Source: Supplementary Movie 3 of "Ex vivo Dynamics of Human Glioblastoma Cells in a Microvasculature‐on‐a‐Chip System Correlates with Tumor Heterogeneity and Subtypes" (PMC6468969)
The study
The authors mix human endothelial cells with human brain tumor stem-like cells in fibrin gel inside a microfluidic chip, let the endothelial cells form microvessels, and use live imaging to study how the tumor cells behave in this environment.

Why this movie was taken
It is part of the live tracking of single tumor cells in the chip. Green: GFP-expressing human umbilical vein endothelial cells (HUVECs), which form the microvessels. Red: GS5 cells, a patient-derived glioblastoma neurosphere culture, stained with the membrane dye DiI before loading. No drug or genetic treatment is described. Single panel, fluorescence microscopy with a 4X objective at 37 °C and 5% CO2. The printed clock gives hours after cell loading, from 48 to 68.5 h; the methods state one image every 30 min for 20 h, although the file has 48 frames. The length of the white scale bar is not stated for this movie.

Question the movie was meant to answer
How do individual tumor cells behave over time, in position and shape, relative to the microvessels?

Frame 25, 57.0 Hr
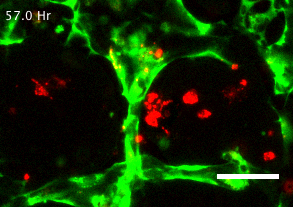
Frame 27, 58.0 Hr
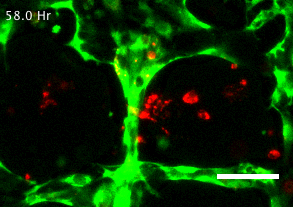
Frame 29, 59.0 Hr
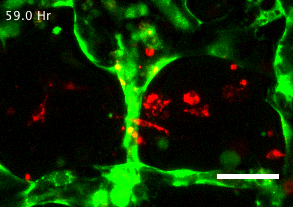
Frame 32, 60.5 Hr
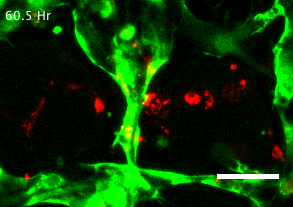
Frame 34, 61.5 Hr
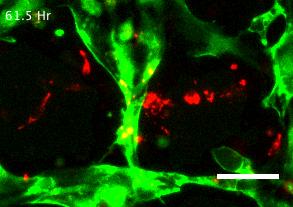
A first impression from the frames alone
A GS5 cell crosses the trunk's projected width without visibly opening or bulging the endothelium. DiI overlaps the neck at 58.0 h, a fine process emerges beyond the far wall at 59.0 h, the body is on that side at 59.5 h, and it is free in gel by 60.0 h. The GFP column stays continuous with no obvious gap, bulge or repair phase, which gives slightly more support to passage over or under than through. Passage through the wall or lumen would be much more interesting, and this projection cannot exclude it. The fine process precedes the body, so passive carriage is unlikely.

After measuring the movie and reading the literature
Tumor cell gets past a microvessel, route unknown
One glioblastoma cell moves from one side of a narrow microvessel to the other in about two hours; the flat, partly saturated images cannot show whether it went over, under or through the vessel, and the paper already prints this cell on both sides.

What cannot be said comes first: the route this tumor cell took is untested. There is no depth, lumen or wall marker, and the one pixel test I could run, loss of GFP under the cell, came out inconclusive.

What is seen is one complete crossing by one cell, in the only time-lapse of tumor cells available. From 57.5 to 58.5 h a DiI-labelled body pulls away from the GS5 mass and overlaps the right side of the endothelial trunk. At 59.0 h one slender object, about 44 by 7 pixels, lies across the trunk, a fine process beyond the far wall, body and tail still on the near side. Half an hour later the body is at the far wall; by 60.0 h it is in gel. Red area in the left gel rises from a few pixels to 127 while that beside the mass falls from 418 to 224. Drift is about a pixel and a neighbouring speck stays put. The cell moved itself.

The trunk keeps its width and shows no visible break. The first reader took this as slight support for passage over or under. I do not: 20-74% of the relevant trunk pixels are clipped, the body crossed the left half between frames, and green is in fact lower under the cell (187 versus 239; right edge -44 to -50). Such dips also occur without a cell in 11-14% of positions, so they do not show an opening either. A round body at 64.5-65 h looked like a positive control, but with matched settings it too is within the null. GFP therefore decides nothing.

Context, rather than these pixels, favours surface crawling (65-70%): the authors report most cells on the vessel surface, no intravasation, and SEM images of tumor cells on the outside. Passage through the strand stays near 15-18%.

The event is already in print. Figure 3b labels this cell '1' right of the trunk at 58.5 h and left of it at 60 h, and Figure 3c plots a matching track. The passages read describe it only as travelling close to or along vessels.

The nearest outside paper, on breast cancer cells on HUVEC networks, saw entry pseudopod-first, exit, and passage underneath, so either route has a precedent in another cancer. What is left is a caution: two-dimensional tracks at 30 min cannot, for this cell, test the statement about the vessel wall. Confocal stacks every few minutes with a lumen dye would.

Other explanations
1. Passage through the strand, between HUVECs or across a lumen. For: overlap with GFP, green 187 versus 239 under the cell, right-edge dip -44 to -50; breast cancer cells do this in HUVEC cables (PMC8331046). Against: dips as deep occur without a cell, no bulge or lasting break; the paper reports none. About 18%, not excluded.
2. Passing above or below in gel without touching the strand. For: 250 um deep chamber, 4X projection. Against: repeated overlap at frames 22-28. About 12%; optically inseparable from the favoured route.
3. Identity swap: a different cell emerged on the left. For: 30 min sampling, crowded mass, two compact red bodies appear in the trunk at frame 29. Against: one connected object straddles the trunk at frame 29 and red area transfers across. About 2%.
4. Drift, carriage with moving tissue, or duplicate frames. Excluded for these frames.

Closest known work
PMC6468969 (source, passages and figures read): same cell and event, Fig. 3b; nothing new is left beyond noting that the side change is undiscussed and its route unresolved.
PMC8331046 (opened, passages; nearest outside paper): live confocal imaging of MB-231 breast cancer cells on HUVEC networks; cells crawl along, penetrate pseudopod-first, exit, or move under a branch. Same: process-led passage relative to HUVEC strands. Differs: breast cancer, HUVEC cables without tubes, depth resolved.
PMC7017006 (opened, passages): glioma stem-like cells wrap the abluminal vessel surface in xenografts, barrier mostly preserved; no crossing timed.
PMC4924994 (opened, passages): intravital perivascular migration of glioblastoma stem-like cells; no side-to-side crossing in passages read.
PMC5602046 (opened, passages): glioma invasion along vessels; no crossing in passages read.
PMC9313491 (opened, passages): glioma stem cells in vascularised chip, invasion distances; no such crossing in passages read.
PMC6102203, PMC3577697 (search abstracts only): transendothelial migration in chips.

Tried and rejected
GFP loss at the cell: the first comparison (187 versus 239) looked like an opening, but the lower trunk was already dim in earlier frames; with a no-cell null it was within range. My first reading that the frame 40-41 body proves the test sensitive did not survive: with matched settings it is only -24 and -32, so I withdrew the claim that GFP leans toward over or under. Trunk widening: none, though the width measure fails in rows where a speck or gap joins the mask (23-31 px). Drift and splicing: frames 1-8 are near-duplicates, outside the event. Micrometre scale not attempted: bar 62 px, length unstated. Tracing the crosser back to the yellow trunk body that exits at 53 h is plausible by eye but it merges with the mass, so not claimed.

